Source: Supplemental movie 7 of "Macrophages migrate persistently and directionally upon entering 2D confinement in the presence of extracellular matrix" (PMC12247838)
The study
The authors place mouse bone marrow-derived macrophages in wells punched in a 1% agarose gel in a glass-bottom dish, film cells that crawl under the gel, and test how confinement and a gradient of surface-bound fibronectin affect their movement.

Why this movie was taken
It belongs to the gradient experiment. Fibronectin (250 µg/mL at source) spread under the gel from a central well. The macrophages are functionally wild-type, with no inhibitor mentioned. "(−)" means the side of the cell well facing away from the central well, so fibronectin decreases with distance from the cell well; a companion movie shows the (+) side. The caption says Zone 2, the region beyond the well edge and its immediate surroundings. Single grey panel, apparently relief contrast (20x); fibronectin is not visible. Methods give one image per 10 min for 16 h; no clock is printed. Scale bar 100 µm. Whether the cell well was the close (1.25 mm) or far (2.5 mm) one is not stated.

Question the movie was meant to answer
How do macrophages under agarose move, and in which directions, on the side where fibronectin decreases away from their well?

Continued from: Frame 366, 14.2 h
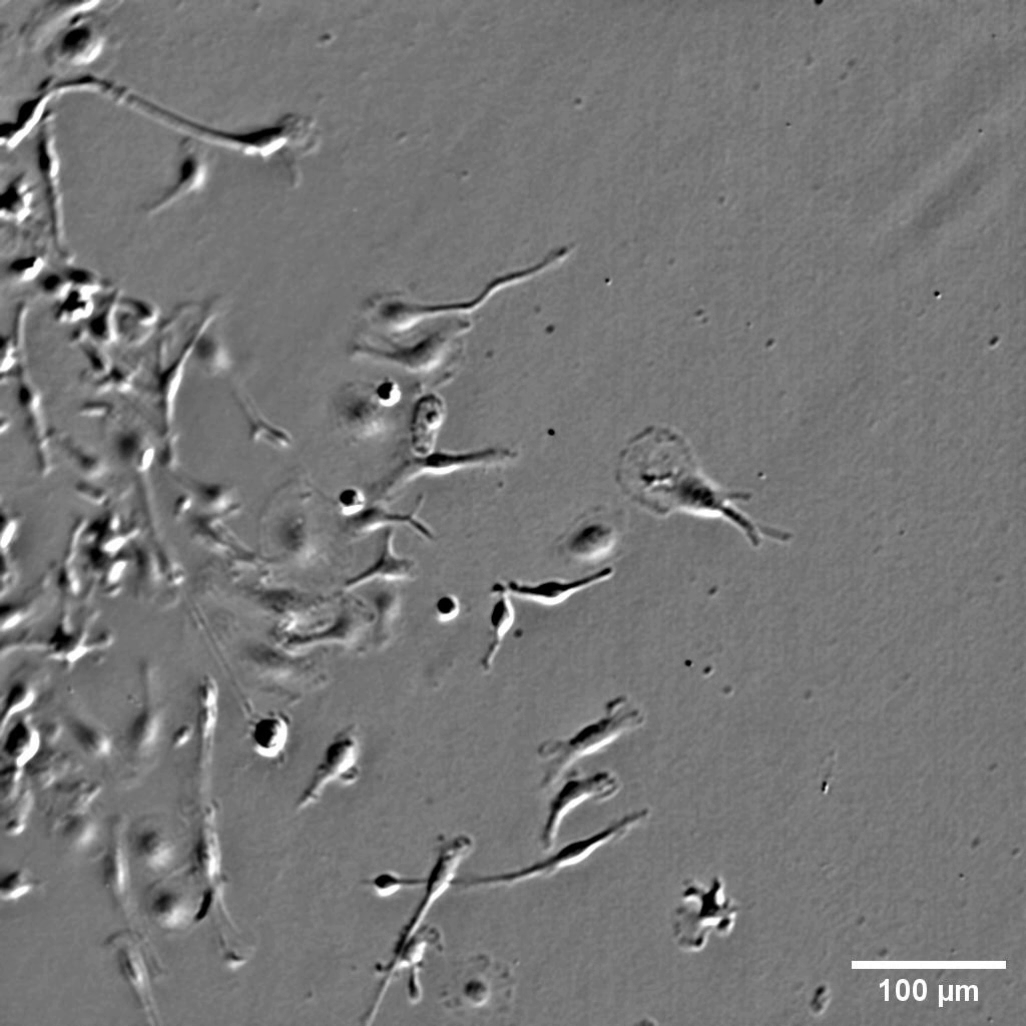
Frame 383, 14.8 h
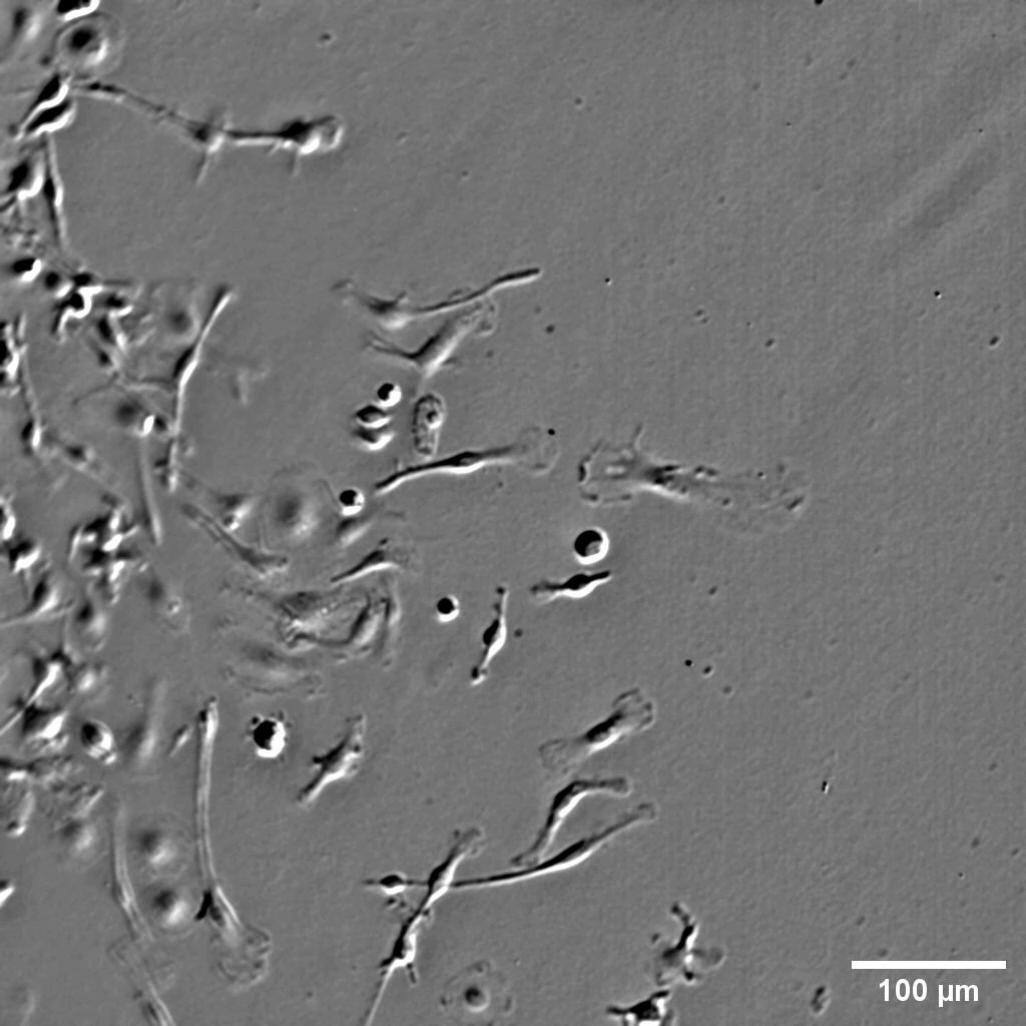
A macrophage beyond the crowd completes mitosis quickly. Flat at 14.2 h, it is round by 14.4 h, cleaved by 14.7 h and two separating cells by 14.8 h. Rounding to cleavage takes about 20 min, as it did for the spindle that divided at 13.0 h, so this gel allows prompt division. By contrast, the cell rounded at the crowd's edge has stayed undivided for more than nine hours and loses its long retraction fibres between 14.5 and 14.7 h, probably as their last integrin anchors yield; a stalled mitosis or a dying cell is possible. An oval scout near the leading macrophage also rounds by 14.4 h but has not divided.

The leading macrophage's inward polarity weakens: its forked outward arms flatten into a second lamella by 14.5 h while the crowd-facing one persists. It stretches to about 150 µm, but its body shifts only about 20 µm inward, as in the 7.3 h tug-of-war.

A mid-field spindle opens an outward fan and advances its tip about 30 µm. The upper scout instead retracts its outer tip about 25 µm while spreading inward, and a crowd-edge process withdraws about 45 µm. The first daughters separate again after touching. Directions therefore remain mixed.

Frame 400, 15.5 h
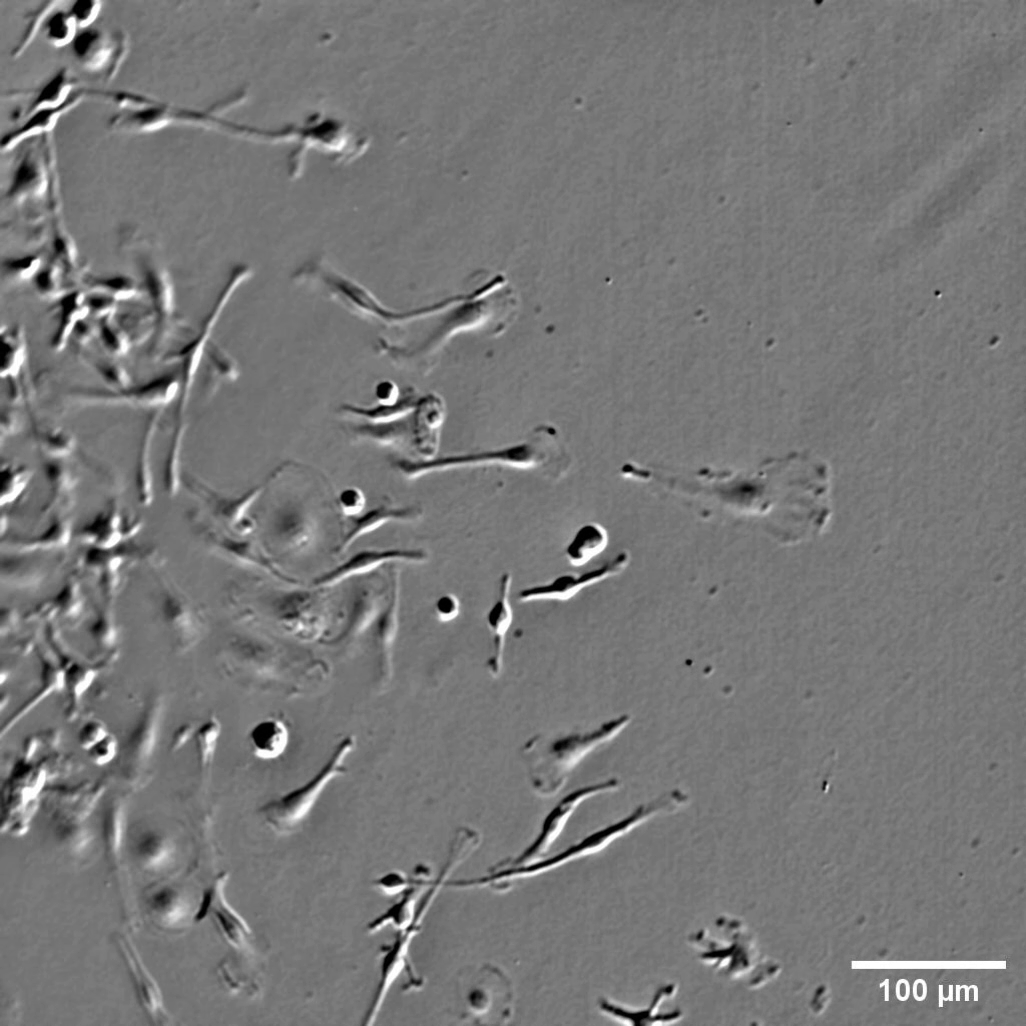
The leading macrophage's second tug-of-war ends in favour of its outward front. Its crowd-facing lamella frays into thin arms and then becomes a tail by about 15.1 h, while the outward lamella broadens into a single fan. The body moves about 50 µm outward. The opposite result to 8.3 h suggests that either end's adhesions can yield to myosin II pulling. This contest, however, began about 80 µm nearer the crowd than the 7.3 h one, on presumably denser fibronectin, so local ligand could still have influenced the winner.

Other polarity choices go inward: a scout with lamellae at both ends thins its outward one into a tail and shifts about 30 µm toward the crowd, and a smaller cell moves similarly behind an inward fan. The mid-field spindle instead advances about 30 µm outward.

The daughters that cleaved by 14.7 h probably regain adhesion fast, sending out processes by 15.1 h. A crowd cell becomes a doublet, and the rounded scout beside the leading cell elongates, probably starting division. The stalled round cell remains undivided.

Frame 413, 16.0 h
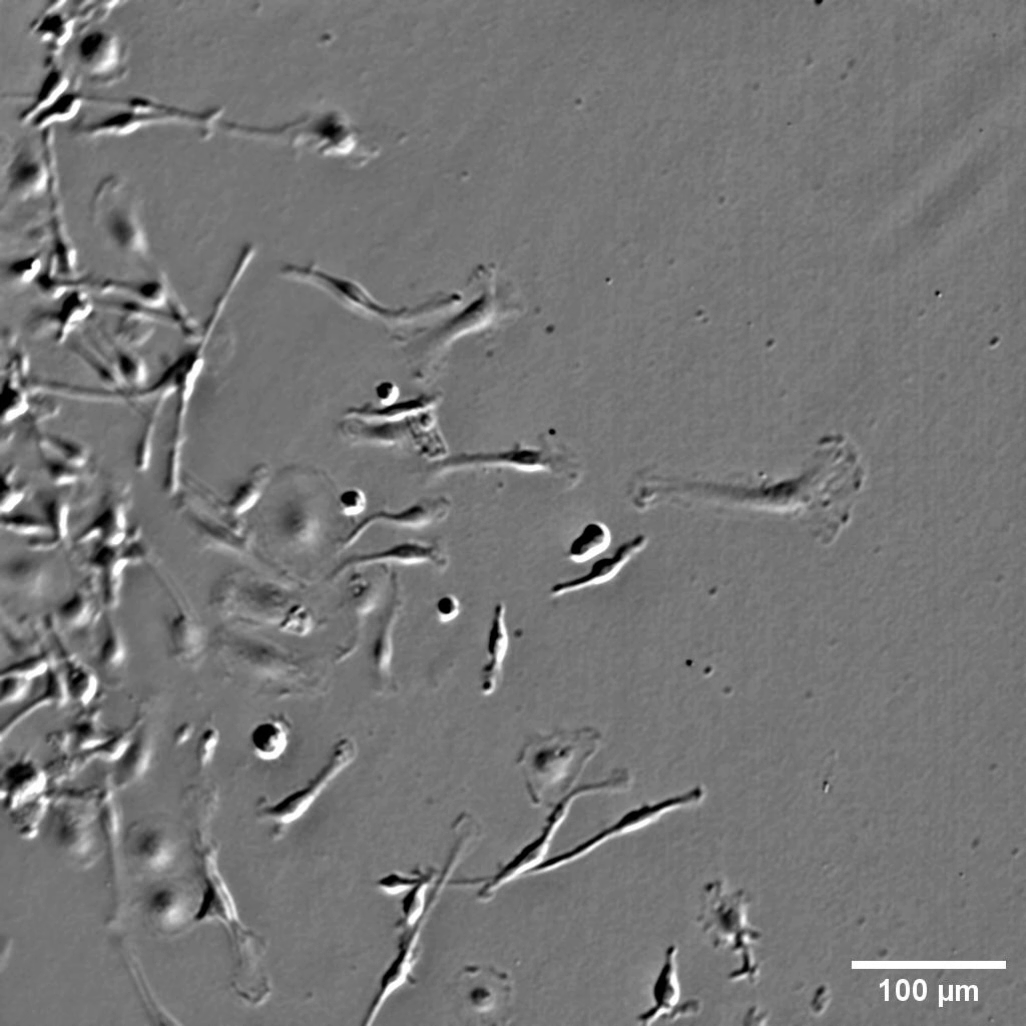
Outward travel dominates the last half hour, but polarity is still unstable. The leading macrophage's body moves about 25 µm outward, while its tail end follows by only about 10 µm. Its fan narrows into a ruffled crescent by 16.0 h and its blunt rear flattens, so another contest between ends may be starting.

Two small spindles move their bodies about 25–30 µm outward behind small terminal fans. The mid-field spindle's tail catches up as its body advances less than 10 µm. Against this, an upper cell's outer tip withdraws about 30 µm, its neighbour's fan collapses into a fork, and the scout that turned inward draws in its tail and spreads all round.

The latest crowd doublet is no longer round, probably respreading. The oval scout has not cleaved, and the stalled cell is unchanged.

Over 16 h, macrophages disperse down the presumed gradient with frequent reversals; whether fibronectin biases them needs the (+) side and tracked populations.

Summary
Macrophages under agarose move by opening an actin-driven front, holding through integrins and hauling in the rear, but their polarity rarely lasts. Fans, spindles and branched forms interconvert, and tails often stay anchored before retracting suddenly, as at 2.5–2.7 h. From 1.7 h onward, some cells leave the crowd while others turn back.

The leading macrophage shows this best. It travels outward until about 7 h, is stretched between two fronts at 7.3 h, and is pulled back by 8.3–9.2 h. It then advances, with further reversals at 12.3 and 14.2 h, and faces outward again by 15.5–16.0 h. From 4.9 h to the end its body gains roughly 80 µm outward, against several hundred micrometres of total path, but at 16 h it is only back where it stood at 7.3 h. For over eight hours it shuttles within a band about 120 µm wide.

Division also adds cells, from 3.0 h in the crowd and by 7.0 h beyond it. By 16 h more macrophages occupy the nearer gel, while the distant gel remains empty. Competing Rac-driven fronts and uneven adhesion release probably explain the reversals, but neither was measured.

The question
The movie answers it partly. It shows how the cells move: fan-and-tail crawling, spindle stretching and multi-armed pausing, with frequent repolarisation. It also shows that they move both ways on the (−) side. The 0.0 and 16.0 h frames show net spread away from the crowd, presumably down the gradient, while 8.3, 12.3 and 14.2 h show clear returns. Spread itself says little about the gradient: in the companion (−) movies with media only and with uniform fibronectin, cells also spread away from their well, and on uniform fibronectin one reaches the far edge of the field by about 10 h. Here none does. Start positions differ and each condition is one movie, so this is not a rate comparison. A total bar to down-gradient movement is excluded, but a weak bias or a soft outer limit remains possible, because fibronectin is invisible, few cells were followed, and crowding, division and random motion also spread cells outward. Deciding needs tracked populations on both sides, graded and uniform.

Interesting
1. The leading macrophage's two tugs-of-war end oppositely: inward at 7.3–8.3 h, outward at 14.8–15.5 h. Winning may depend on momentary adhesion strength, but the inward result came about 80 µm farther out, so ligand density is not excluded. In melanoma cells on fibronectin, opposing lamellipodia can alternate, one growing as the other retracts, and more fibronectin makes this commoner [PMC5436877]. The outcomes are clear, the cause a guess. Image paxillin and a Rac reporter in many such cells, on graded and uniform fibronectin.

2. Macrophages go through division very unevenly. Some cleave within about 20 min of rounding (13.0 and 14.7 h), while a crowd cell takes about two hours (7.8–9.8 h). Recovery varies too: one pair stays round for over two hours after cleaving by 7.0 h; another, cleaved by 14.7 h, sends out processes by 15.1 h. A crowd-edge cell stays round and undivided from about 5.5 to 16.0 h. Stiff gels prolong mitosis in confined epithelial cells while soft ones do not [PMC7063569], so local confinement is a candidate; death could explain the last cell. Confidence in the timing is good. Test with histone and death markers under gels of different stiffness.

3. An upper cell that leaves the crowd at about 5–8 h draws its tail into a strand about 150 µm long, which stays attached for more than four hours as the cell wanders. From 12.7 to 14.2 h the strand thickens into a stout process and the cell moves outward again; by 14.8 h a second small cell meets it and then moves back toward the crowd along it. This origin makes a living tail or retraction fibre much likelier than an intercellular bridge. Confidence in the sequence is fair, in its function low. Membrane labelling and laser cutting would show whether it holds the cell back or guides others.

